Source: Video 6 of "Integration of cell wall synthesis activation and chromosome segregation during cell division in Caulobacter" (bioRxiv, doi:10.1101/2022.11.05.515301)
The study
The authors work on the bacterium Caulobacter crescentus and ask how FzlA, an essential division protein that binds FtsZ, relates to the cell wall synthases FtsW and FtsI. They change FzlA levels and use time-lapse imaging, single-molecule tracking, genetics and biochemistry.

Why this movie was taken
It is one of several example time-lapses of cells making excess FzlA (about 20 times the normal level) in an otherwise wild-type background; an empty-vector strain is the control, filmed separately. Overexpression was induced with 0.3% xylose for 1 h before and throughout imaging. Newborn swarmer cells were isolated by density centrifugation and placed on agarose pads. Single panel, phase contrast: cells are dark on a grey background, with no fluorescent marker. 49 frames, one every 5 min, 4 h in total; time zero is the start of filming, not birth. No clock or scale bar is visible in the two frames checked, and the pixel size is not given.

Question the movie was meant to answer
How does a cell with excess FzlA grow and divide over the filming period, and what becomes of it and any progeny?

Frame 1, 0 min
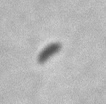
The subject is a single Caulobacter crescentus cell, a short, gently curved rod with smooth sides and no visible waist, so it has not begun to constrict detectably. That fits the newborn swarmers isolated for this experiment, though phase contrast cannot show the flagellum, a stalk or the Z-ring. In wild-type cells the curvature comes from crescentin, a filament along the inner side of the bend.

Normally a swarmer does not replicate its DNA until it differentiates into a stalked cell. As the chromosome origins segregate, MipZ at the poles restricts FtsZ to near midcell, where it assembles into a ring and recruits the division machinery. FtsW polymerises glycan strands and FtsI crosslinks them, building the new wall that drives constriction and forms the two new poles. FzlA binds FtsZ and is essential for division; other work suggests it helps to switch on FtsWI.

This cell has already had an hour of xylose induction, so FzlA should be well above normal, although nothing in the image reports its level. The shape still looks ordinary, so any excess has not visibly disturbed it. The test is whether surplus FzlA changes when, where or how fast the cell constricts, how the envelope is shaped there, and whether its daughters can keep growing and dividing.

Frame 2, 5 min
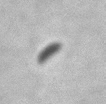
The cell has not visibly changed its growth or division state in these 5 minutes. It has about the same length and width, and still shows no waist. That is expected this early: in other work Caulobacter takes roughly one and a half to two hours or more per cycle, so 5 minutes of elongation would add only a few percent to the length, less than the blur at the poles can resolve. The cell also stays in place, so the agarose is holding it, and any flagellum it carries is not moving it.

The inner side of the bend looks slightly flatter. A small roll of the curved cell or a focus shift could produce this, so I would not read it as loss of the crescentin-dependent curvature. The surplus FzlA presumed present has therefore not triggered detectable constriction; whether FtsZ has begun to gather at midcell cannot be seen without a label.

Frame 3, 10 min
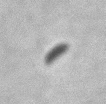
The cell is still in its pre-constriction phase, with no measurable change in length or width and no waist that persists on both flanks. Its displacement is not swimming: faint marks in the surrounding pad shift by the same amount and in the same direction, so the field drifted while the cell stayed fixed relative to the agarose and kept its orientation.

The inner side of the bend remains shallow but has not straightened further, which fits the earlier reading of a small roll or focus change better than a progressive loss of curvature. New wall is probably being inserted along the sidewall, but too little to resolve over 10 minutes. So far, about 70 minutes after induction began, any surplus FzlA has not forced visible early constriction. That is plausible if FzlA acts through FtsZ and the division machinery, which may not yet be assembled at midcell; this unlabelled image cannot show whether they are.

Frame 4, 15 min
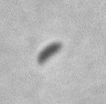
The cell is still in its pre-constriction phase. Its length and width match those at 10 min within the blur at the poles, but against the start of filming it is now about 4% longer, which is at the limit of what can be resolved; sidewall synthesis is probably already under way. Neither flank narrows near midcell. The cell and the surrounding pad shift together by the same amount, so this is again field drift, with no sign of swimming.

The body still reads as a gentle crescent, with its outer side clearly bowed. The curvature is therefore not being progressively lost, which supports the earlier view that the flatter inner side came from a small roll or a focus change. The slightly cleaner outline probably also reflects focus, so I would not take it as thinning of the cell.

Growth this slow is not evidence of a defect: in other work, Caulobacter swarmers grow markedly slower in the first third of their cycle, before DNA replication begins (PMC11474046). About 75 minutes after induction began, any excess FzlA has produced neither early constriction nor a visible defect in envelope shape.

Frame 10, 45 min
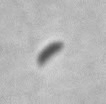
The cell is now clearly elongating: it lengthens by roughly a tenth over these 30 minutes while its width stays about the same. The gain builds up gradually and exceeds the frame-to-frame blur at the poles, so the very slow growth of the first minutes was real and not arrest. New wall is being added along the long axis. In other work, Caulobacter first elongates by dispersed insertion, then by FtsZ-dependent insertion near midcell before it constricts (PMC8429850); with no marks on this surface, I cannot tell which dominates here.

The body remains a smooth crescent, and its bend is at least as clear as before, which further argues against loss of curvature. No waist persists on both flanks. The cell is probably passing through or nearing the swarmer-to-stalked transition, but no stalk can be distinguished. About 105 minutes after induction began, any excess FzlA has neither blocked elongation nor caused visible constriction.

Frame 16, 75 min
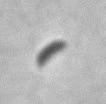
The cell is still elongating without dividing, and it is growing faster than before: it gains roughly 15% in length over these 30 minutes, against about a tenth in the previous half hour. It also widens by a few percent. An empty-vector control cell gains the same 15% over the same period and widens in the same way, so this looks like ordinary growth of the cylinder after the slow swarmer phase. About 135 minutes after induction began, any excess FzlA has not stopped growth.

The inner side of the bend is more clearly hollowed by 75 min, while the outer side looks slightly flatter near midcell. This could be the first hint of constriction, with FtsZ-guided FtsWI starting to turn wall synthesis inward. However, crescentin-dependent curvature in a longer cell, or a small roll, would also hollow the inner side, and the width measured across the cell does not dip at any one place. I would not yet call constriction; a waist that deepens on both sides would settle it. Division proteins may already be assembled at midcell, but that remains a guess without a label.

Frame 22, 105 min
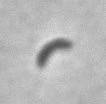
The cell is still elongating without a clear constriction, and its growth accelerates: it lengthens along its axis by about 30% in these 30 minutes, twice the gain of the previous half hour. Width stays about the same. In other work, Caulobacter swarmers grow slowly in the first third of their cycle and then speed up (PMC11474046), and an empty-vector control cell also speeds up before dividing, so the acceleration need not come from FzlA. Part of the gain could come from the cell settling flatter on the pad.

The bend deepens steadily into a marked crescent, faster than elongation alone would produce. Crescentin probably contributes by slowing wall growth on the inner side, and a slow roll that shows more of the bend could add to it. In wild type, too, the cell becomes more tightly curved in the second half of the cycle, as constriction becomes prominent (PMC4894450).

The outer flank is smoothly bowed with no matching notch, so the hollowing I raised at 75 min as possible early constriction now looks like curvature. At most, the cell is very slightly slimmer about 60% of the way along, within the range that blur could produce. About 165 minutes after induction began, any excess FzlA has not produced a visible waist.

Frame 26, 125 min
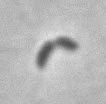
The cell is now constricting, so FtsZ and its partners must be directing FtsWI-dependent wall synthesis inward. The outer flank shows at most a faint flattening at 110 min, a shallow notch by 115 and a clear one by 120. By 125 min both flanks converge on a narrow, paler neck of about half the normal apparent width, paler probably because less cell material remains there. The neck still joins the halves, and phase contrast cannot show whether their cytoplasms are already separate.

The cell also lengthens by about a fifth, and part of this could be new pole wall. The neck leaves one half slightly longer, about 56% of the total, close to the 54% on the stalked side reported for wild type (PMC4894450); I see no stalk, so the identity is a guess. The shorter half swings inward, so the bend sharpens at the neck, perhaps because the thinned envelope flexes.

Excess FzlA has clearly not blocked constriction. The neck narrows over the 15 minutes from 110 min; an empty-vector control cell narrows to a similar degree in about as long, starting somewhat later. One cell of each cannot show an acceleration, and blur hides the true onset.

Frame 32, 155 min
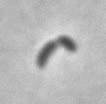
The cell finishes closing its neck, and both halves then abruptly shrink. The neck keeps thinning until 135 min while both halves lengthen slightly. Between 135 and 140 min the shorter half loses about a tenth of its length and the longer half about 6%, both become darker, and they shift position together. The darkening roughly matches the loss of area, so each half seems to hold the same material in a smaller volume. The pad texture does not change, and an empty-vector control cell shows no such drop when it divides, which makes a focus change a less likely explanation. The cells probably lost water, and so turgor, as the envelope closed, perhaps through a weak spot at the new poles; the movie has no marker for either.

The two halves then behave differently. The longer one lightens and regains its former length by 155 min, so it is growing again. The shorter one stays dark and compact.

By 145–155 min two tapered or rounded ends, probably the new poles built by FtsWI, meet at a sharply pinched junction. Because they still touch, phase contrast cannot tell a remaining envelope link from separated daughters lying side by side. The shorter half turns further than the longer one, through about 15 degrees over the interval.

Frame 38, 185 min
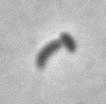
The two new-pole ends are sliding out of line, so the daughters have probably finished cytokinesis and now behave as separate bodies. The shorter cell pivots steadily, through about 20 degrees in these 30 minutes, while its far end stays nearly in place. By 185 min its near end projects beyond the junction, and the longer cell's tapered tip abuts its flank near that end. Blur still allows an off-centre envelope remnant acting as a hinge, or simple adhesion.

The longer daughter keeps growing, gaining roughly 15% in length at similar width, with its curvature becoming clearer. Its tip advances toward its sister, so this elongation probably pushes the shorter cell round; nothing here requires flagellar motion.

The shorter daughter does not grow. Its outline looks slightly shorter and broader, probably from a tilt or roll, and its area has stayed the same since it shrank at 140 min. In an empty-vector control movie the shorter daughter gains about a third in length in the 45 minutes after division, and other work describes swarmers as slowed in early growth (PMC11474046), so a complete standstill already looks abnormal. The unrecovered shrinkage suggests that this daughter was damaged as division finished, though that is an inference.

About 245 minutes after induction began, any excess FzlA has left at least one daughter able to elongate. Neither shows a new waist.

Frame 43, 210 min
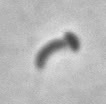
The longer daughter keeps elongating as a separate cell and pushes its sister along. It gains about a fifth in length in these 25 minutes at similar width while its far pole stays nearly in place, so the growth shows as an advance of the new-pole end. This is faster than just after division, so it appears to have recovered fully from its brief shrinkage. Its bend deepens gradually. Crescentin-biased growth probably contributes, but resistance from the sister or a slow roll could also bend it.

The shorter daughter now mostly shifts ahead of the advancing tip and turns little. The contact has moved from near its new-pole end to about the middle of its flank, which favours simple contact or adhesion over a link between the new poles.

The shorter cell still does not grow: its area has been flat for 70 minutes. The founding swarmer gained more than a tenth in length in its first 45 minutes, so a normal swarmer lag does not explain this, and growth arrest is now the better reading. Its darker, compact outline fits a cell that lost volume and did not regain it; tilt may add to the effect. About 270 min after induction began, neither daughter has a persistent new waist.

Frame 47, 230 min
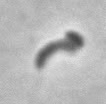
The longer daughter is still elongating, by about a fifth in 20 minutes, and its new-pole end now slides along or partly beneath its sister instead of pushing her straight ahead. Its old pole stays nearly fixed while the other end emerges on the inner side of the bend, most clearly from 220 min. The shorter cell swings progressively outward about her nearly stationary upper end, as expected if growth forces the other end aside. Free sliding supports completed separation, with nothing pointing to swimming.

The longer daughter has probably also begun its second constriction. A stretch about 60% of the way from its old pole becomes slimmer and paler at 225 and more so at 230 min, losing roughly a fifth of its width while the body on its old-pole side keeps its own. The founder constricted at nearly the same relative position, which favours FtsZ-guided wall synthesis over a bend forced by the sister. The broad, pale region beyond it is probably the new-pole part lying against or under the sister and partly out of focus. The overlap leaves deflection or local widening possible.

The shorter daughter still shows no lengthening. About 290 min after induction began, neither cell shows the loss of contrast expected of lysis.

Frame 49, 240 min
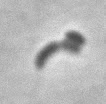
The longer daughter is now constricting, so FtsZ-guided, FtsWI-dependent wall synthesis has turned inward for a second round of division. The slimmer stretch narrows and pales further at 235 min, and by 240 both flanks converge on a neck. That progression settles the early-constriction reading over tip deflection or local widening; the broad region beyond is mostly the new-pole half lying beside or partly under the sister. The neck sits about 60% of the way from the old pole, as expected of Caulobacter's asymmetric division, though overlap hides the exact ratio.

This waist appears about 115 min after the founder's. In other work, most stalked daughters start DNA replication without the swarmer delay (PMC11474046), which would make the second round quicker. An empty-vector control's longer daughter pinches again about 50 minutes after division, against roughly 90–100 minutes here, so this daughter may have lost time recovering from its shrinkage; with one cell of each, that is a guess.

The shorter daughter is nudged slightly outward and turned, with no lengthening or waist, so she has not grown for about 100 minutes. At about 300 min of induction, excess FzlA has therefore allowed one complete division and a second constriction, without visible lysis, but only one daughter is proliferating. Completion of the second division lies beyond this movie.

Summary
A *Caulobacter* swarmer elongates by inserting sidewall, then FtsZ and its partners turn FtsWI-dependent wall synthesis inward, dividing the cell into unequal halves. Here the founder grew slowly at first, about 4% by 15 min and 13% by 45 min, then faster. By 105 min it was about 70% longer than at the start, only slightly wider, and had become a marked crescent without a clear waist. A notch appeared at 110–115 min and the neck thinned until 135 min, with the longer half making up about 56%. Between 135 and 140 min both halves abruptly shrank and darkened, probably losing water as the envelope closed. The longer daughter recovered by 155 min; the shorter one did not.

The longer daughter, probably the stalked one, kept elongating. Its old pole stayed nearly fixed while its other end pushed the sister round and then slid along or under her (155–230 min). It began a second constriction at about 225 min and had a clear neck by 240 min. The shorter daughter did not grow or constrict in the 100 minutes after she shrank, but did not lyse.

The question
The movie shows that this cell, under conditions expected to give excess FzlA, still elongates, constricts at about 110–135 min and divides into two daughters with different fates. One grows and starts to divide again; the other halts. The authors present this movie as an example of one daughter halting growth after division. In their empty-vector movie both daughters keep growing: the shorter one gains about a third in length in the 45 minutes after division.

It does not show that excess FzlA speeds constriction. The authors report that from many cells (19.8 against 16.9 nm/min), but this cell's neck closed in about as long as the single control cell's. It also does not establish what stopped the shorter daughter, nor the FzlA level, the Z-ring, the moment of cytoplasmic separation or the outcome of the second division.

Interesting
1. Both halves lose about a tenth of their area in one 5-minute step as the neck closes, and darken in proportion. The same drop occurs in the companion movies where both daughters halt or one lyses, and not in the control cell. Overactive constriction may leave the new poles leaky, with one daughter resealing and the other not. I am fairly confident of the shrinkage, and less so of a leak. Image with a membrane-impermeant dye and a cytoplasmic fluorescent protein, in both strains.

2. The longer daughter's old pole stays nearly fixed while the rest of the cell advances. A holdfast could anchor it, or the agarose could resist it unevenly. I am confident of the movement, not the cause; displacement does not locate wall insertion. Test a holdfast-deficient mutant and label the holdfast with lectin.

3. The crescent deepens before and during division. The control cell also bends around the onset of constriction, and wild-type cells curve more tightly at this stage in other work (PMC4894450), so surplus FzlA need not be the cause. Crescentin-biased growth and a slow roll could both contribute. Confidence is low to moderate. Compare three-dimensional curvature at matched lengths in the control, the overexpression strain and a crescentin deletion.

